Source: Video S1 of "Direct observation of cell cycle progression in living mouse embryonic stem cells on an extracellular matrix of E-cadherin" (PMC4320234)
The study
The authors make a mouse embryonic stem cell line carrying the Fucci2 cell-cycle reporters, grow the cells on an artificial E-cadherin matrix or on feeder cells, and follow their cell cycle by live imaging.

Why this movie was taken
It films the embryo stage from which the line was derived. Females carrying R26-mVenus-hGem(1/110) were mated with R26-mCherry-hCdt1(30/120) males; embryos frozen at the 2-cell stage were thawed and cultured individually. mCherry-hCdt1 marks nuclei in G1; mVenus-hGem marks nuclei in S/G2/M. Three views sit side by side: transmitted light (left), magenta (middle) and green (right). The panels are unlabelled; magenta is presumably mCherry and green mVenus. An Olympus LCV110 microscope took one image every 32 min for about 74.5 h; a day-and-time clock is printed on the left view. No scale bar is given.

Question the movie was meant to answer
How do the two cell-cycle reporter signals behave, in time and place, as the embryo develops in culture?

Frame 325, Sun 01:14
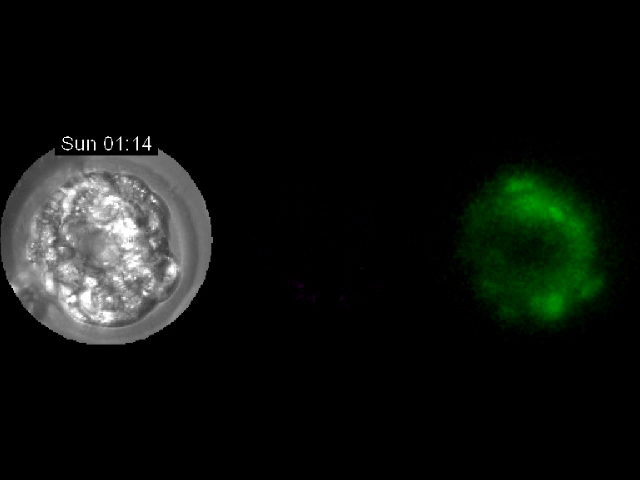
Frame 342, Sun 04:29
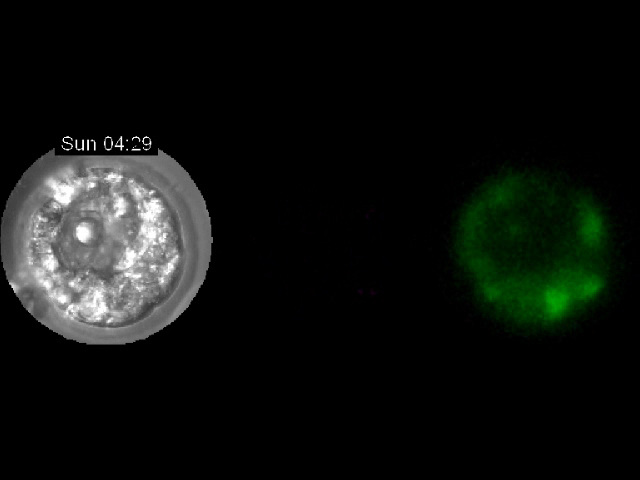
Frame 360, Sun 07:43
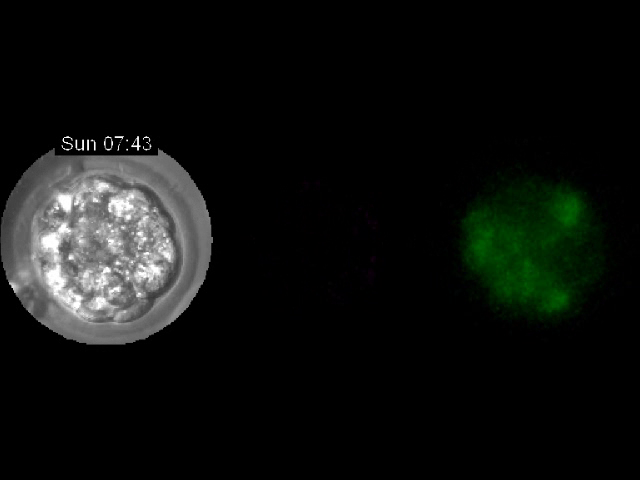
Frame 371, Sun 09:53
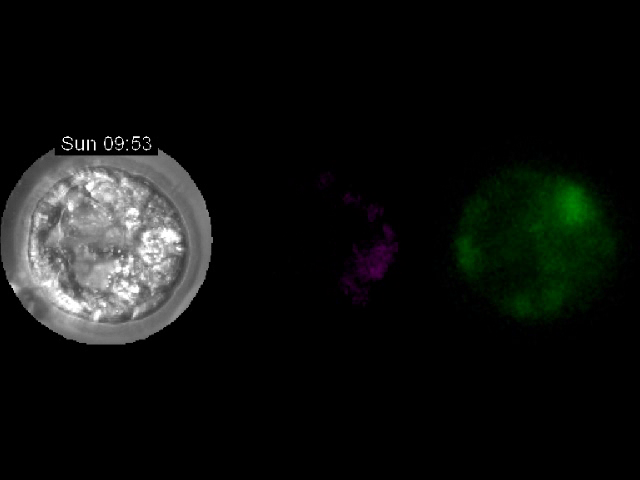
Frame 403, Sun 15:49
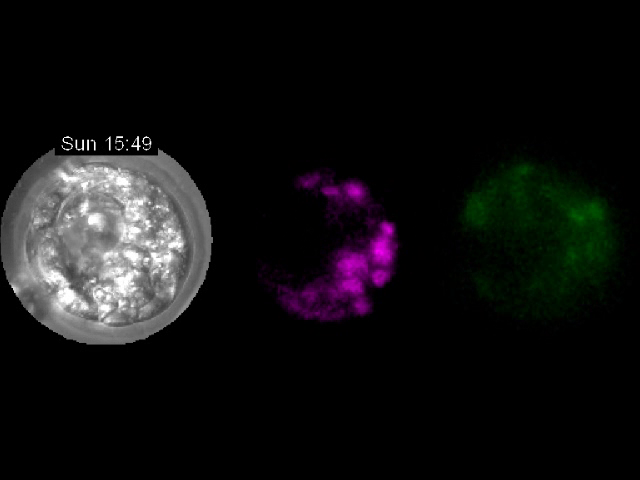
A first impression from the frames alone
Many cells seem to switch on mCherry within about an hour after a long near-absence, then keep accumulating it. Seen: mCherry is almost absent from Sun 01:14 to 07:43, forms a patch by 08:48, and rises into numerous lumps by 15:49 as mVenus fades. Division timing had been staggered until now. Inference: the near-common onset suggests an embryo-wide signal, such as a G1 checkpoint after repeated collapse, a diapause-like pause, or changed reporter expression, more readily than separate cells drifting into G1. Dying or granular tissue can also fluoresce, and the early patch shows no separate nuclei.

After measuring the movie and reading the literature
Late embryo's G1 marker appears in stages
Late in this film of one cultured mouse embryo, a marker of cells that have not begun copying their DNA rises strongly, but it comes on region by region over about four to seven hours, no more in step than earlier in the same film.

Two tests limit this report. Local loss of green before magenta, expected if cells pass through mitosis into G1, is no better than chance here: 4 of 9 sectors, against up to 4-5 of 9 in rotated controls. The decisive tests (cell tracking, EdU, cell-death staining, reporter-free siblings) cannot be run on this file.

What is seen is a large rise of the presumed G1 reporter in one embryo. Magenta stays near the display floor from Sun 01:14 to 07:43, then climbs from 8 to 65 (thousand grey levels) by 08:48 and to 680 by 15:48, about nine times any earlier blastocyst value. The floor is clipped, so the quiet period is not a true zero.

'Many cells within about an hour' is too strong. Around the rim, 3 of 12 sectors pass the main threshold within 1.1 h of the first, 9 of 12 by the end, and 3 never. Onset spans 6.5-7 h (SD 2.1-2.3 h). Earlier, from Sat 12:00 to Sun 01:00, the same measure gives SD 2.1-3.2 h; so the late event is about as staggered, which meets the reader's own refutation criterion in regions, though not in single cells. On Saturday morning the spread was smaller, but only 2-4 sectors lit up. A lower threshold gives a more synchronous picture, usually 5 of 9 sectors within 1.1 h at the lowest, so a common trigger with uneven response is not fully excluded.

Contraction sharpens the apparent onset: magenta and radius changes anticorrelate (about -0.5) and the first signal falls at a contraction, but the rise continues through re-expansion. Granular tissue was present during the magenta-empty hours, against simple autofluorescence; yet magenta ends higher on the brightest tissue (51.8 v 33.1), and stress-induced arrest remains open.

The best account, at about 50%, is staggered entry into a long G1 or G0, with the reporter accumulating. Support is indirect: the paper's differentiating ES cells do the same and its self-renewing cultures do not, and accumulation after cycle exit is published (PMC3774768). Cause, lineage and nuclear identity are untested.

The source paper does not report the rise; its text says the morula G1 signal 'rapidly disappeared', and none of its figures, all opened, shows the embryo. The nearest opened paper shows regional cell-cycle arrest in mural trophectoderm (PMC9425295). What remains new is live timing in one embryo. Two cited papers on these mice were not readable, so interest is low.

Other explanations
1) Embryo-wide switch (checkpoint, diapause-like pause, reporter turned on): about 12%. FOR: abrupt first appearance; at the lowest threshold usually 5 of 9 sectors start within 1.1 h; a common signal with uneven response or detection is not excluded. AGAINST: 3 of 9 at >6, range 6.5-7 h, 3 of 12 never; stagger (SD 2.1-2.3 h) is like Sat 12-Sun 01 (2.1-3.2 h).
2) Contraction or focus lifting weak signal above the clipped floor: contributes to the abruptness; about 10% as main cause. FOR: onset falls at a contraction (radius 81 to 67.5 px); changes in magenta and radius anticorrelate (Spearman -0.51 before onset; -0.55, p 0.052, after). AGAINST: the signal doubles from 76 to 156 during re-expansion to 84 px; contractions at Sun 02:19 and 06:38 gave no rise.
3) Stress or dying tissue: autofluorescence or a stress-induced arrest with true reporter signal; about 25% together. FOR: repeated collapse, granular tissue, prolonged illumination, no reporter-free sibling; magenta is higher on the brightest tissue (51.8 v 33.1 at the end) and correlation with granularity rises to 0.26. AGAINST simple autofluorescence: granularity 9-11% throughout, including the magenta-empty hours. Stress arrest is not excluded.
4) Display scaling or light leak: about 3%. A leak exists at Fri 17:25 only; late background stays at the clipped 0, which weakens this as a test.

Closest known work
NEAREST OPENED: PMC9425295 (passages): mural trophectoderm down-regulates cell-cycle genes and loses Ki67 by E4.5 while polar does not; the cell-cycle gene group also falls in E3.5+24 h cultured blastocysts. Same: late, region-specific slowing of the cycle. Differs: fixed tissue/RNA; lineage known. Left as new: only live timing of a G1 reporter rise in one late cultured embryo, lineage unknown.
PMC3774768 (passages): Fucci Cdt1 probe (mKO2) keeps accumulating after exit to G0. Same: accumulation. Differs: cell line and immune cells.
PMC8915856 (passages): Fucci ES cells lose green and delay in G1 as medium ages. Same: culture-linked G1 delay. Differs: ES cells.
PMC5864232 (passages): endoreplication review; no matching Fucci embryo result found.
PMC5720591 (abstract only): short G1 lengthens as pluripotent cells differentiate.
Abe et al. 2013 and Sakaue-Sawano et al. 2013, cited by the source, were searched for but not found and not read; they may contain comparable embryo movies, so print novelty is uncertain.

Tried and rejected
Withdrawn from my first draft: 'mostly after the opposite marker has faded there'. With lasting loss required and rotated controls, green first occurs in 4 of 9 sectors (3-5 across settings), controls up to 4-6. Single-crossing lags of 1.6 to 6.5 h in five sectors are therefore only suggestive.
Also tried: common onset (narrowed by); compression hiding signal (frame 361, probably a keyframe, almost empty); rescaling; contraction as sole cause; simple granule autofluorescence. Whole-panel red-green correlation (-0.03 to 0.15) and green in a fixed pixel patch were uninformative because the embryo moves. Counting and tracking cells in the early patch was not possible. The radius-magenta correlation assumes independent time points, which they are not.

